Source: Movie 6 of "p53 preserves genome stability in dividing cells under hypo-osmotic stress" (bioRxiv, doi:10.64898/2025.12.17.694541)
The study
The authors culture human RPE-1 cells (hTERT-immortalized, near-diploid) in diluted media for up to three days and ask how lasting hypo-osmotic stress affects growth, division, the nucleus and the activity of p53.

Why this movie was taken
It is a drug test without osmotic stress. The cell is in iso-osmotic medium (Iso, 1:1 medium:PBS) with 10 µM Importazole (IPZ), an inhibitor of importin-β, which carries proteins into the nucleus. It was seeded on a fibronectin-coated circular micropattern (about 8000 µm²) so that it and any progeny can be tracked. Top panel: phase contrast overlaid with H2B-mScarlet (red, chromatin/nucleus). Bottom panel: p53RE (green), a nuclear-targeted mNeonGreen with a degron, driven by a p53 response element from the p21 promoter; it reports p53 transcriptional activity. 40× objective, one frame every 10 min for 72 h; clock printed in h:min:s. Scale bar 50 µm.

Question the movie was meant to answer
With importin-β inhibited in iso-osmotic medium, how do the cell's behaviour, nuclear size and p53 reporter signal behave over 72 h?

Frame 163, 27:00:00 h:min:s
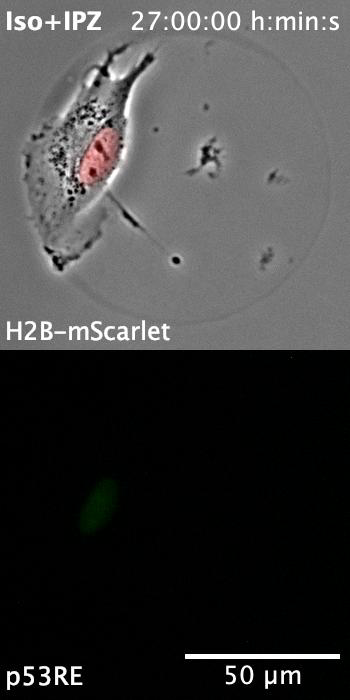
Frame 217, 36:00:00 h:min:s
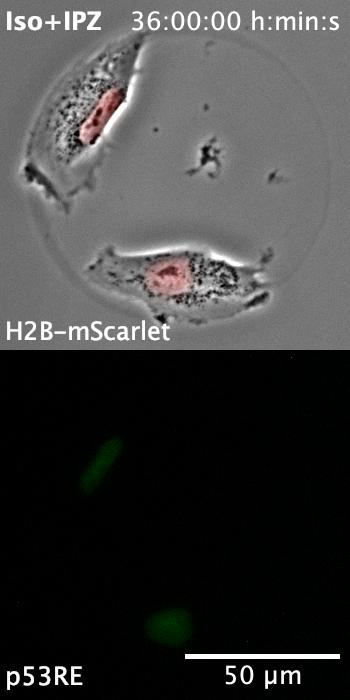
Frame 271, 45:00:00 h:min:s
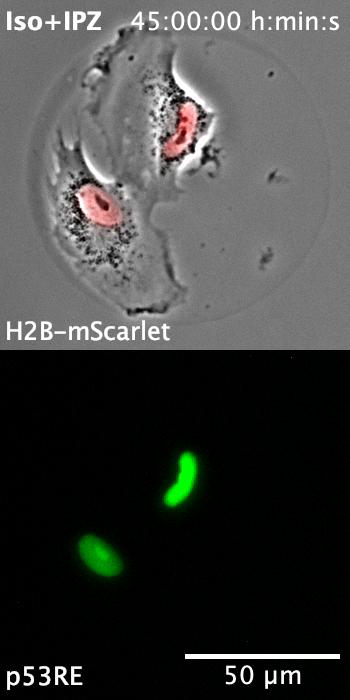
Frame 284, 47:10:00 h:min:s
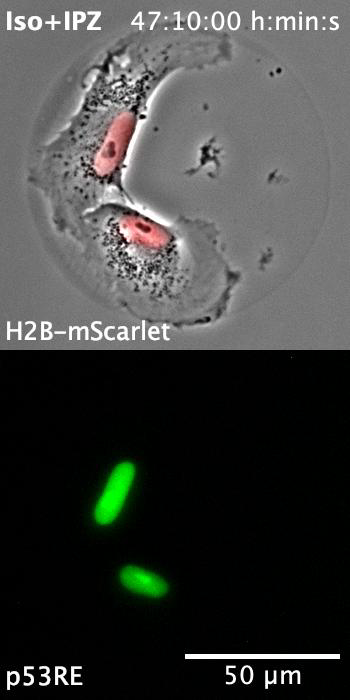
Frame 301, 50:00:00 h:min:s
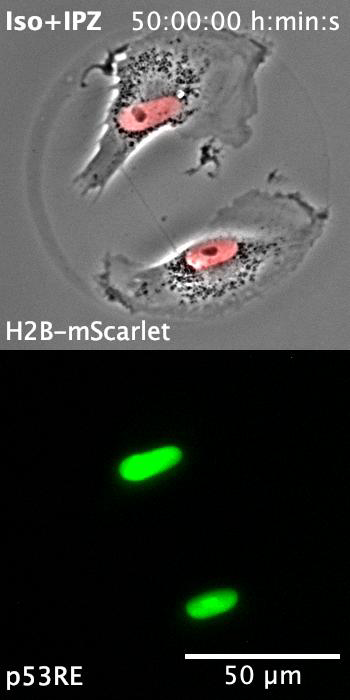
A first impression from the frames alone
The p53 response appears only after the lineage has rebuilt its nuclei through mitosis. Seen: the mother spends about 32 h in Importazole with only a faint, slowly rising p53RE signal, then divides briskly. Within 3-10 h of birth both daughters raise p53RE several-fold relative to H2B-mScarlet, and neither divides in the next 39 h. Known: a finished interphase nucleus needs less bulk import than one refilling after mitosis, and slow mothers can pass p21 or p53 memory to daughters. Inference: weak import inhibition may be tolerated until the nucleus must be rebuilt, so mitosis would act as the trigger. Simple elapsed drug time or inherited stress would look the same in one lineage.

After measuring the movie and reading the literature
P53 reporter climbs faster after the cell divides
With nuclear import partly blocked, this one cell's p53 reporter creeps up for 32 hours and then climbs about ten times faster in both daughters a few hours after division; the source paper already reports and plots this, using this very cell as its example.

The tests that would show mitosis is the cause could not be run: no movie has an undivided Importazole cell, drug added around mitosis, or a cell held in G2. What follows is one lineage: one mother, two daughters.

The observation holds in two of two daughters. The mother's reporter crept up at 0.6 display units per hour. Mitosis took about 40-50 minutes. The daughters began at or below her level, then bent upward about two hours after their nuclei reformed, at 9-12 units per hour, without saturation and without H2B following. The fold change, about five by nine hours, depends on the unknown black level; the rise itself does not. Because the mother was already rising, division marks an acceleration rather than a first appearance. Her slow rise may not even be p53, since p53-null cells keep a basal reporter signal.

Of four other movies, one repeats the pattern: a hypo-osmotic lineage, both daughters. Two lack it as expected: an undivided hypo-osmotic cell, and untreated daughters until crowding. One speaks against a clean gate: with CB-6644 the reporter climbs before division and does not speed up after it.

The paper already contains the finding. Figure 6C is this very cell, and Figure 6D-E gives 112 daughters of 56 mothers with small nuclei and faster reporter production. The text says nearly all stopped dividing after the first mitosis. That mitosis-aligned bend in asynchronous mothers is the best evidence against elapsed drug time. The undivided comparison I found is for hypo-osmotic cells only, and those also rise modestly. Inherited stress stays open; glucose-starved RPE1 mothers pass p21 to daughters. A mitotic timer is unlikely here because mitosis was of normal length, but the repeating hypo-osmotic example spent about 100 minutes in mitosis, so it is not a clean second case.

Mechanism is untested. The authors invoke small nuclei concentrating p53, the first reader import demand in refilling nuclei; the movie cannot tell them apart. A size-only calculation with the paper's constants fits untreated daughters roughly but underpredicts five of six treated ones. Sisters of similar size respond unequally. In two of three pairs the larger nucleus at nine hours made more reporter; in the CB pair the smaller did. These are projected areas, which track volume only moderately, on a display-scaled movie, and this cell responds far more than the population mean of about 1.4-fold. I therefore treat it as a prompt for reanalysis. The finding is real, already published, and scored low.

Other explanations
1. Elapsed drug time, about 20%. For: Movies 5 and 6 both accelerate near 34-37 h on the clock. Against: the mitosis-aligned bend in 56 asynchronous IPZ mothers; Iso and undivided Hypo flat or drifting at that clock time (1 movie each), though these do not test IPZ. Undivided IPZ cells would decide.
2. Stress or p21 memory from a slow mother, about 30% as contributor. For: 32 h mother with rising reporter; shown for p21 in glucose-starved RPE1. Against: reporter per daughter first halves and stays flat, so no passive carry-over; a delayed effect stays open.
3. Mitotic timer, under 10% here: about 40-50 min, normal for RPE1 (50.3 min; 19% arrest at 50-59 min), with 10-min sampling. In Movie 5 mitosis lasted about 100 min to anaphase, so the one movie that repeats the pattern is itself confounded.
4. Reporter import or maturation, about 5%: weak import should lower a nuclear reporter.
5. Display scaling or focus as cause of the rise, under 5%; as inflation of fold change, likely.
6. DNA damage or mis-segregation, about 10%: none seen at 10-min sampling; gamma-H2AX is low in Hypo (Supp Fig 5A), not shown for IPZ.

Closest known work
Nearest: the source preprint 10.64898/2025.12.17.694541 (opened). Same cell, same result, quantified in 112 daughters. Left as new: nothing in the observation; only a weak sister comparison in the mechanism.
PMC10359942, Zheng 2023 (opened, passages): glucose-starved RPE1 mothers pass p21 to daughters, which arrest; same mother-daughter logic, different stress, no import block.
PMC11821534, Fulcher 2025 (opened, passages): mitosis over about 60-90 min lowers MDM2 and gives p53 arrest in the next G1; same timing, but this IPZ mitosis was normal in length.
PMC5364389 (not opened; search opening only): S-phase damage raises p21 in mother G2 and daughter G1.
PMC4946878 (not opened; search opening): 53BP1/USP28 arrest after prolonged mitosis.
PMC12807859 (not opened; search opening): blocking import at mitotic exit, chromatin folding.
PMC7226044 (not opened; search opening): importazole or KPNB1 knockdown in HNSCC.
Eight searches gave no other importazole and mitosis-gated p53 report.

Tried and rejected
- Saturation: rejected as cause, none clipped to +10 h.
- Lamp or focus step near 36 h: rejected, H2B stays at 41-43 as green rises; background 0-1.
- Common clock-time jump: rejected, Movies 4 and S1 do not jump then.
- Prolonged mitosis in Movie 6: rejected.
- Area bias from fixed threshold: half-maximum areas keep the sister ordering at 9 h, but over 2-9 h the IPZ sisters differ little (0.77 versus 0.72), which weakens my earlier size argument.
- Offset sensitivity: run; the model excess survives 40 units in IPZ but nearly vanishes for one Hypo daughter (1.10 versus 0.91).
- A check swapped Movie 5 sisters; replaced by the gap-free tracking of a check.
- Dropped: the stronger claim that larger nuclei respond more, because CB goes the other way.
- Early faint nuclei in Movies 4, 5, 7 and S1 segment poorly and are not used.

